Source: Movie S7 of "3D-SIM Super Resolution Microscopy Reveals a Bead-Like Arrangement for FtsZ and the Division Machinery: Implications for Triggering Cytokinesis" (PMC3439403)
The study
The authors use 3D structured illumination and deconvolved wide-field fluorescence microscopy to examine how FtsZ, a tubulin-like protein that forms the Z ring at the division site, is arranged in Bacillus subtilis and Staphylococcus aureus.

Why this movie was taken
It follows FtsZ in live S. aureus, a spherical bacterium whose Z rings lie in many orientations. The cells (strain SA98, SH1000 background) carry native FtsZ plus FtsZ-GFP (green) made from a low-copy plasmid, induced with 0.05 mM IPTG in L-broth. Only the GFP signal is shown; cell outlines are not marked. Because GFP bleached in this strain under 3D-SIM, conventional wide-field images were taken on an OMX Blaze system and deconvolved. Single panel, 6 frames, one every 10 s; the printed clock runs from 0 to 50 s. Scale bar 0.8 µm. The colour bar at lower right is a time indicator, not an intensity scale.

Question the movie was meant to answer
How is FtsZ-GFP fluorescence distributed around the Z ring in live S. aureus cells, and does that distribution stay the same or differ over tens of seconds?

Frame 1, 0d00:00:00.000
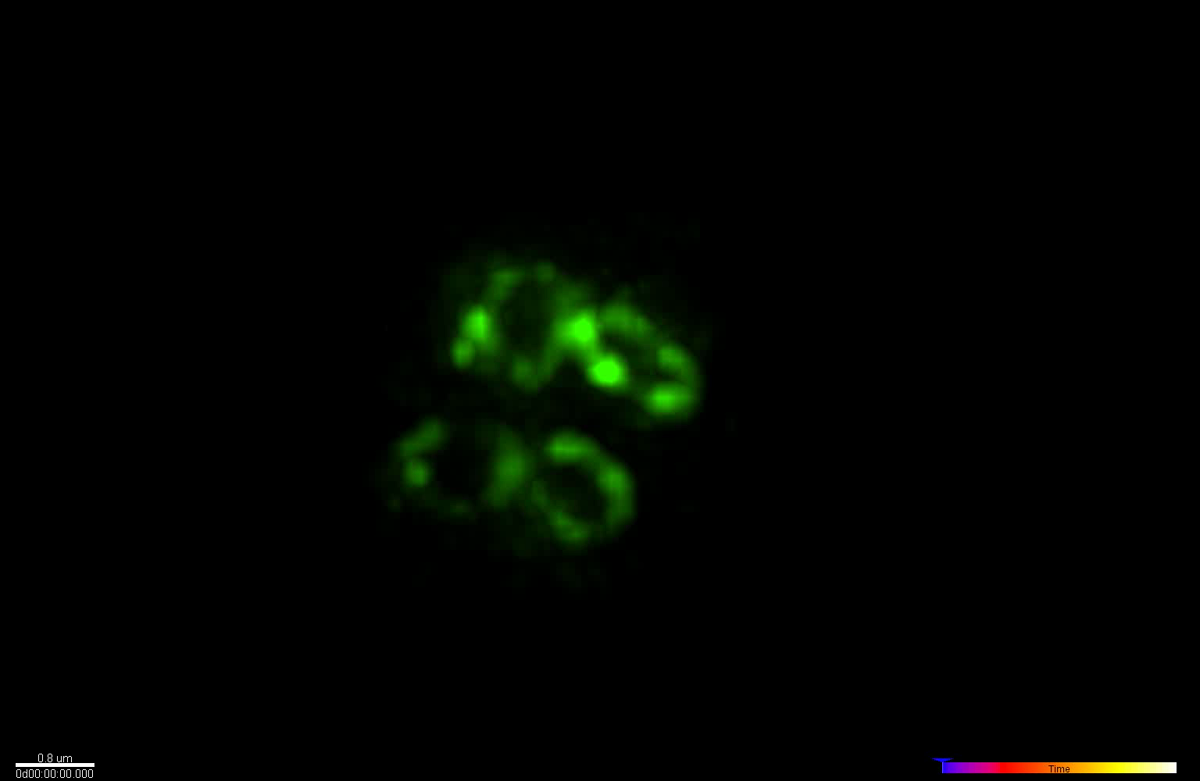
FtsZ, the bacterial relative of tubulin, binds GTP and polymerises under the membrane at midcell, forming the Z ring that recruits the septal wall-building machinery. In other work, filaments are short and subunits exchange with the cytoplasmic pool, with half-times of about 10-30 s in E. coli (PMC2432035), so a ring can persist while its contents turn over. S. aureus is nearly spherical and divides in successive, roughly perpendicular planes, so rings lie at many angles to the objective and some can be viewed around their whole circumference. Here FtsZ-GFP is incorporated alongside native FtsZ and reports where the protein is concentrated.

Four neighbouring cells appear to have assembled Z rings, about 0.9-1.2 µm along their longer axis with a dark centre, so none shows FtsZ closed down to a late, constricted septum. The upper right ring is seen steeply from the side, with an apparent short axis of only about 0.5 µm; the lower right ring is nearly face-on. FtsZ is unevenly distributed around them: the lower right ring carries broad dense arcs joined by fainter stretches, while the upper right ring has compact, very bright foci separated by dim segments. Tilt can brighten the two ends of a ring, and the bright patch where the upper two rings meet may combine both cells' signal, but tilt cannot explain the patches on the nearly face-on ring. One frame cannot say whether these dense patches are fixed or being remodelled.

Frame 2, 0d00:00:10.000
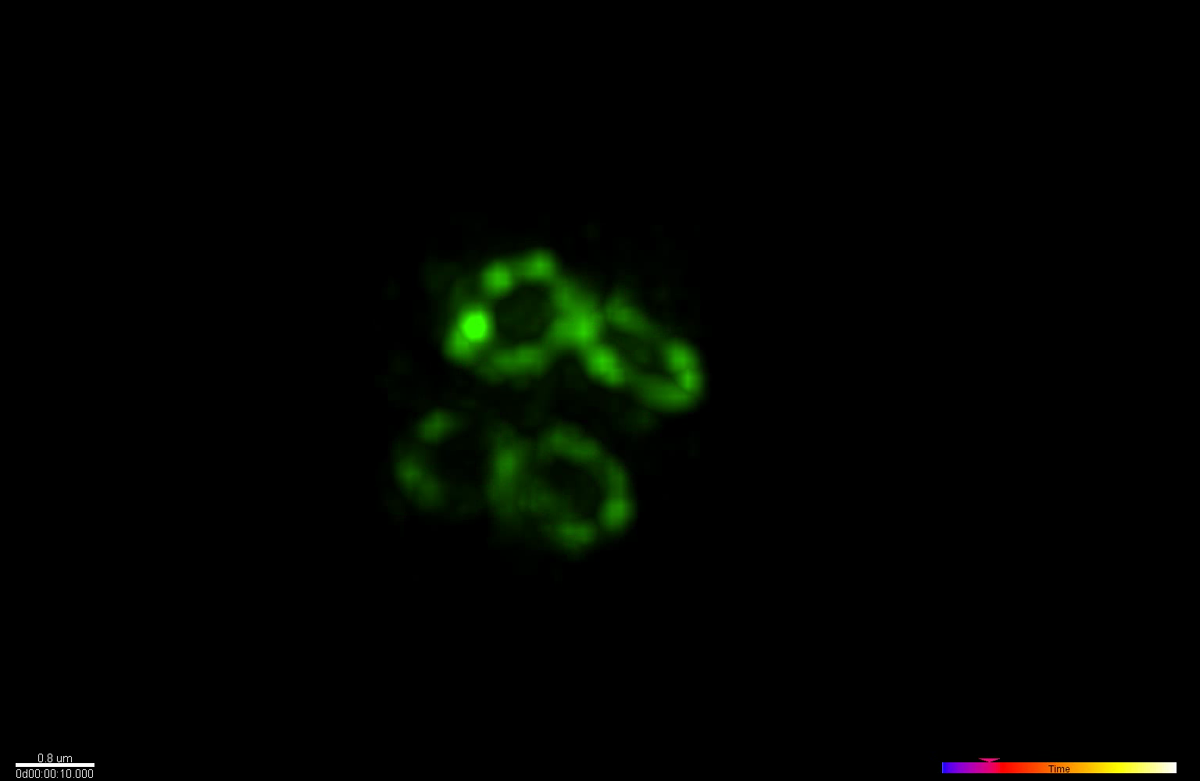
FtsZ is being redistributed within each ring while the rings stay in place at about the same size, so the dense patches seen at the start are not fixed. In the upper left cell, FtsZ-GFP has built up at the left focus, in two foci along the top and in a fuller arc along the bottom. Its upper right neighbour has lost much of its brightest focus, the patch where the two rings meet has also weakened, and its lower right patch has spread into a weaker arc as the far end brightened. The lower right ring now has a new dense spot low on its outer side, while its upper arc has faded. The lower left ring changes least.

Bleaching cannot produce these gains, and a small focus or tilt change would not easily give such different local gains and losses, though it may contribute. GTP-driven subunit exchange probably lets filaments shrink in one place and grow in another. Treadmilling, reported in later work at about 28 nm/s in B. subtilis (PMC8079713) and about four times the 15-16 nm/s of septal synthases in S. aureus, so roughly 60 nm/s (PMC10994846), could shift a patch 0.3-0.6 µm in 10 s, so this sampling cannot separate travel from local disassembly and reassembly.

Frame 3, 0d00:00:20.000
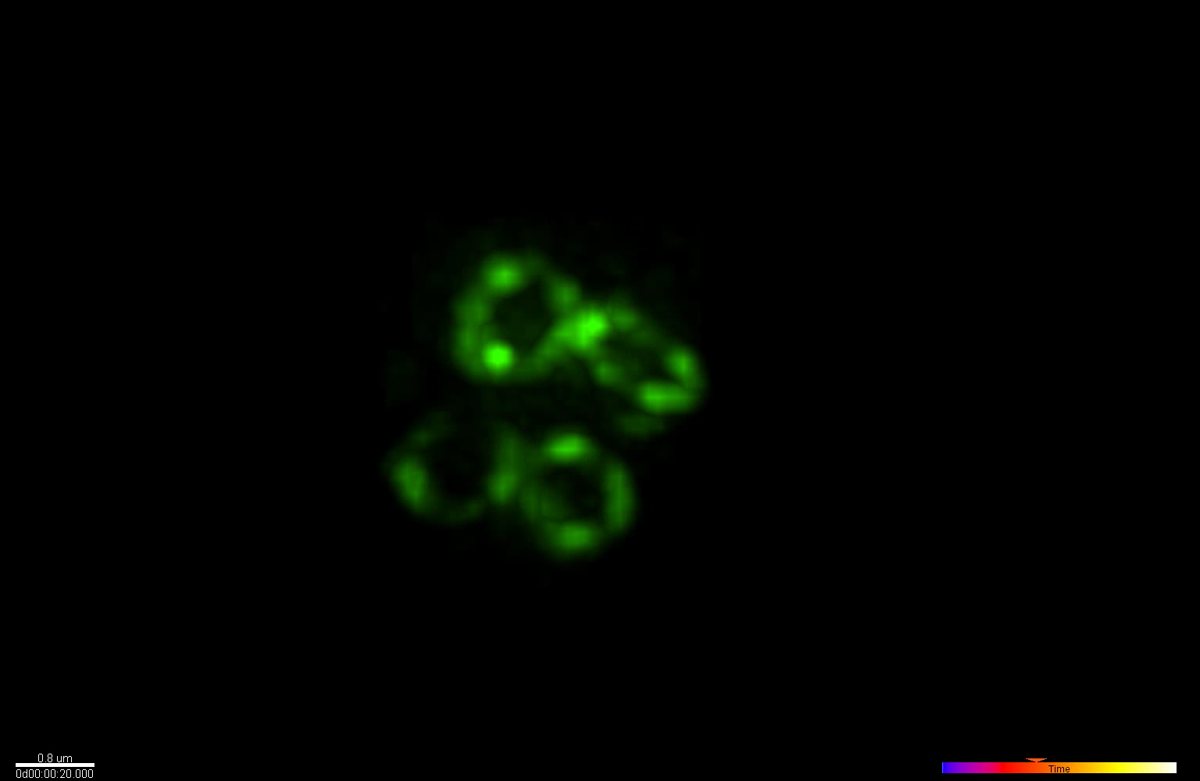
FtsZ keeps rearranging within rings that hold their position and size, so the remodelling continues beyond a single interval. In the upper left cell, the dominant focus on the left side is replaced by a similarly compact one about 0.4 µm further along the ring, at the lower left, while the old site dims to a moderate arc. If this is the same FtsZ cluster, it advanced at roughly 40 nm/s, between the treadmilling speeds later reported for B. subtilis and S. aureus, with subunits added at one filament end and lost from the other. Loss at one site and assembly at the next would look the same at this sampling. One of the two foci along the top is also lost.

The other cells change in their own ways: the lower right ring gathers FtsZ into dense patches at its top and bottom as its outer spot spreads into an arc, and the upper right ring gains along its lower edge and where it meets its neighbour while its inner lower patch fades. The lower left ring loses its upper patch and gains on its left side. Its bottom remains very faint, so that stretch holds little FtsZ-GFP; whether sparse filaments bridge it cannot be told here.

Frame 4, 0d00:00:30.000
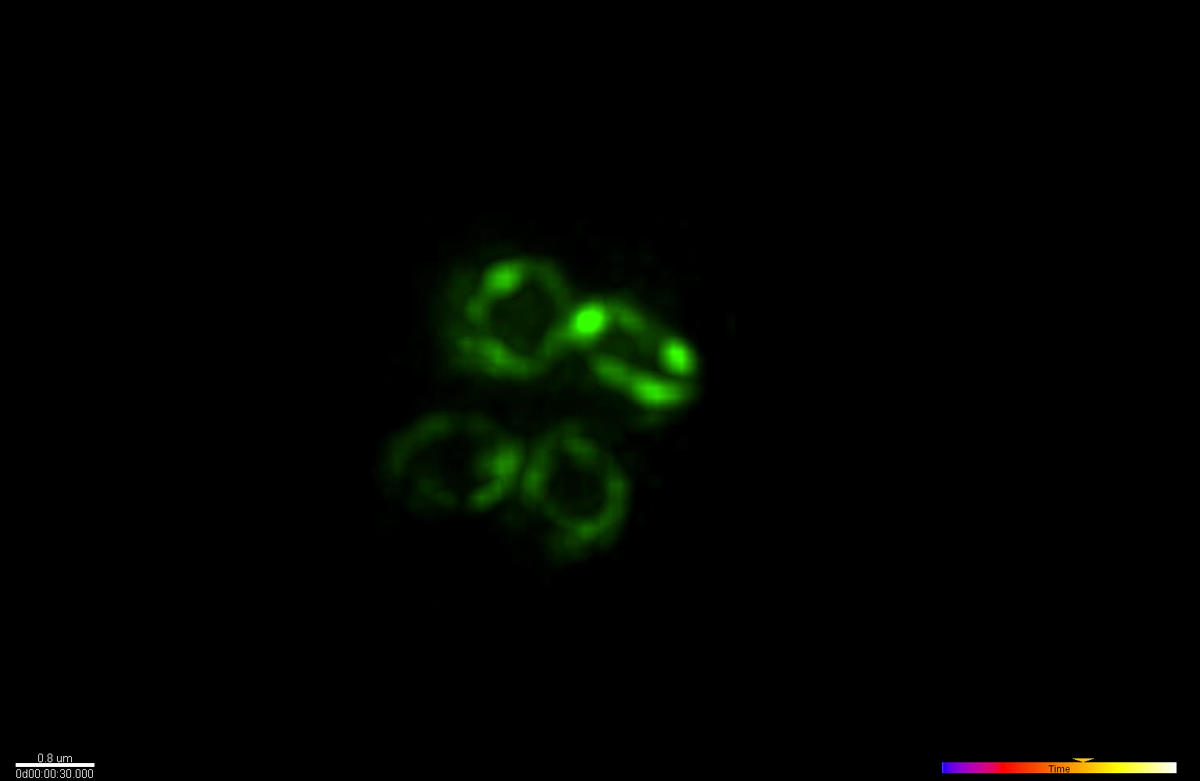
FtsZ is losing dense patches in some rings and concentrating in another, with all four rings still open. In the upper left cell, the compact lower-left focus is gone, leaving only a moderate, elongated arc along the bottom, while the focus at the top persists. No equally compact cluster appears another 0.4 µm along, which weakens the idea from the last interval of one cluster travelling steadily; probably its filaments shortened or spread out, returning subunits to the cytoplasmic pool.

The upper right ring does the opposite, with FtsZ condensing at its far end, staying dense where it meets its neighbour and extending along its lower edge. The lower right ring loses its dense top patch and gains on its weak left side, becoming more even. The lower left ring loses its left patch, gains on the right and regains a faint upper arc. Three rings also dim as a whole, by about 10-30%, while the upper right brightens slightly. A shared change of focus, or some bleaching, could cause that overall dimming, so it need not mean FtsZ left those rings; it does not readily explain the local gains within rings that dimmed.

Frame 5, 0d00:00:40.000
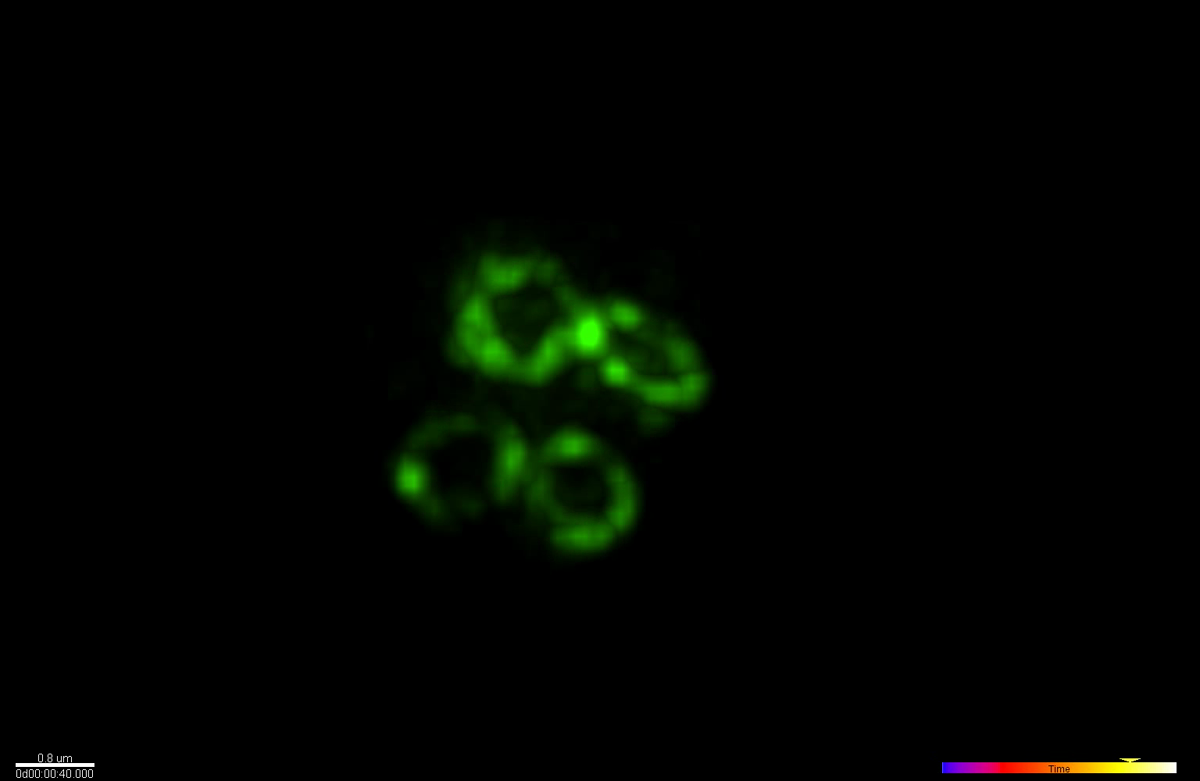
FtsZ is reassembling into dense patches in the lower two rings while dispersing from one in the upper right cell. The lower left ring builds a compact focus on its left side, where only faint FtsZ remained at 30 s. The nearest dense patch then was across the ring, about 1 µm away in a straight line and further around the membrane, too far to arrive in 10 s even at the roughly 60 nm/s inferred for treadmilling in S. aureus. Subunits probably joined from the cytoplasm, or sparse local filaments gathered together.

The lower right ring, nearly even at 30 s, again carries separate dense arcs at its top, right and bottom, while its left side weakens. The three rings that had dimmed regain about 20-45% of their signal together, so much of that dimming was probably a passing focus change rather than bleaching or FtsZ loss; the left focus of the lower left ring rises several-fold, far more than its ring as a whole. In the upper right ring, the far-end focus spreads into a weaker arc as two foci form near its neighbour; the bright junction persists, possibly fed by both cells. The upper left ring refills its left side and bottom. All four rings stay open.

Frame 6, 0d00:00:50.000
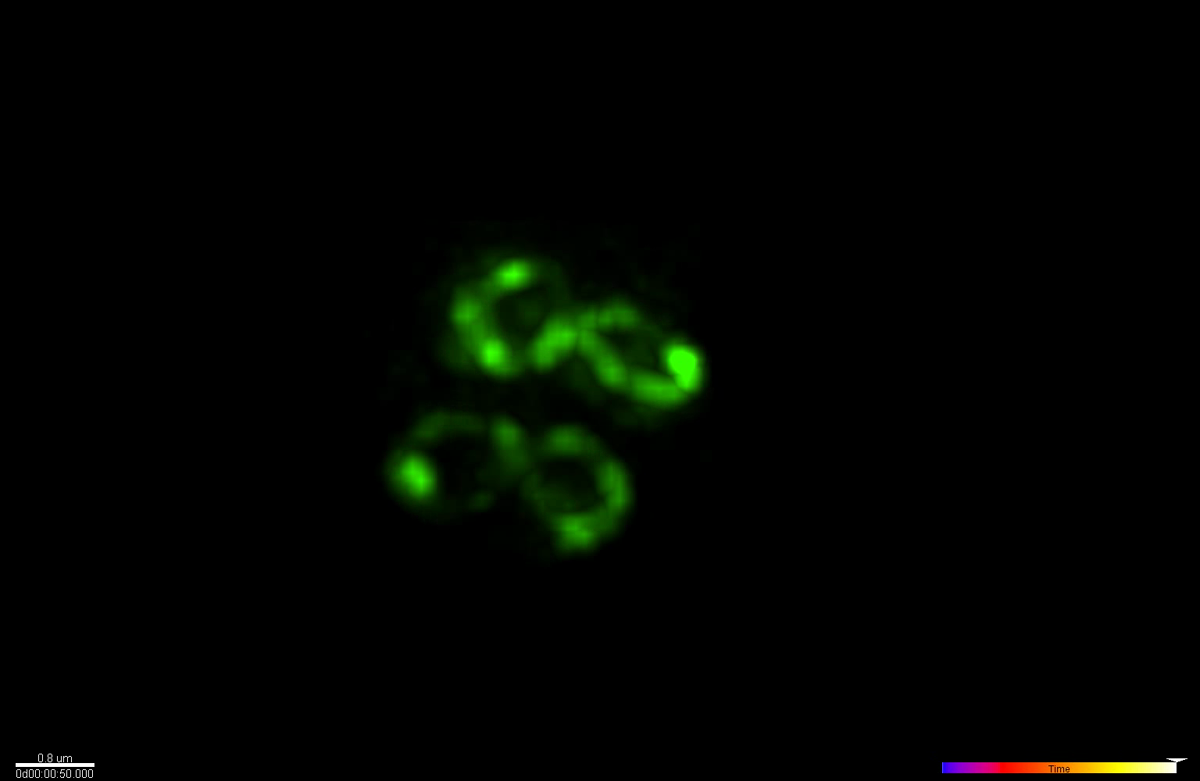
FtsZ again condenses at the far end of the upper right ring, where a focus formed at 30 s and spread by 40 s, so one stretch of ring can lose and regain dense FtsZ within about 20 s. Meanwhile the bright focus between the upper two cells disperses into a longer arc. It lay about 1 µm away, so the new focus more likely drew on cytoplasmic subunits and on the weaker arc that lay some 0.25 µm away at the ring's tip, within treadmilling reach. Tilt may exaggerate brightness at this end, but the ring's outline barely changes.

The upper left ring breaks its nearly continuous left and bottom arc into separate foci, with a gap opening at the bottom. One of them, at the lower left, lies within about 0.1 µm of the compact focus seen at 20 s and dispersed by 30 s, so FtsZ has condensed there again. Turnover is not uniform: the lower left ring keeps and enlarges its left focus while its right patch shrinks, and the lower right ring changes only modestly. Over 50 s, the rings stay open at similar size and their total signal shows no net loss, so bleaching is minor, while their FtsZ is repeatedly redistributed, consistent with a discontinuous, dynamic assembly of filaments.

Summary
FtsZ polymerises with GTP under the membrane into a Z ring, which recruits the septal wall-building machinery. In other work its subunits exchange with half-times of about 10-30 s in E. coli (PMC2432035), so a ring can persist while its contents turn over. Here four neighbouring cells keep open rings of about 0.9-1.2 µm for 50 s, with no evident constriction, while FtsZ-GFP is repeatedly redistributed within them. At 0 s dense foci and arcs alternate with dim stretches. By 10 s FtsZ has concentrated on the left of the upper left ring and left the brightest focus of its upper right neighbour. At 20 s a compact focus lies lower on the upper left ring; by 30 s it has dispersed, and at 50 s a focus is back there. The lower right ring is nearly even at 30 s, then patchy again at 40 s, when FtsZ also condenses on the left of the lower left ring. At 50 s that focus is larger, and a very bright one has re-formed at the upper right ring's far end. Local filament assembly and loss, treadmilling or both probably drive this.

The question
FtsZ-GFP is unevenly distributed around the Z ring, and the pattern changes over tens of seconds. Every frame shows uneven rings; 0 and 10 s show the first redistribution, and 30, 40 and 50 s show patches forming, dispersing and re-forming. Change is partial: from one frame to the next each ring keeps some of its pattern. Total signal shows no net fall over 50 s, so bleaching does not drive the changes. The movie answers the question clearly at this level for these four cells. It only partly shows whether dim stretches are true gaps: unlabelled native FtsZ could fill them, and diffraction-limited wide-field imaging cannot resolve filaments. Tilt and deconvolution may alter patch contrast, and three rings dim together at 30 s and recover at 40 s, probably through focus; no fixed-cell control measures how much such fluctuation adds. At 10 s sampling the mechanism remains unanswered: a patch could treadmill 0.3 µm at the B. subtilis speed (PMC8079713), or about 0.6 µm at the speed inferred for S. aureus (PMC10994846).

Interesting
First, FtsZ returns to similar places: the upper left ring's lower left (20 and 50 s), the upper right ring's far end (30 and 50 s) and the lower left ring's left side (0-20, then 40-50 s). Membrane anchors or wall-synthesis complexes might favour assembly there. Confidence is low: the last two sites are the ends of tilted rings, where projection brightens any FtsZ, so the first, on a less tilted ring, is the better candidate. Faster, longer imaging of face-on rings with labelled FtsA or EzrA would test it.

Second, FtsZ is often dense where the upper two cells meet, until it spreads at 50 s. Contact might influence assembly, but overlapping signal from both cells, added to tilt, is more likely. A membrane dye and 3D imaging would separate the rings; isolated cells would provide a control.

Third, neighbouring rings remodel out of step: between 20 and 30 s the upper right condenses FtsZ as the lower right evens out. Independent turnover in each cell is plausible, but four cells are few and the shared dimming of the other three rings in that interval shows that part of the change is common to them. Cross-correlating patterns scaled to each ring's total, with fixed cells controlling for imaging fluctuations, would test this.

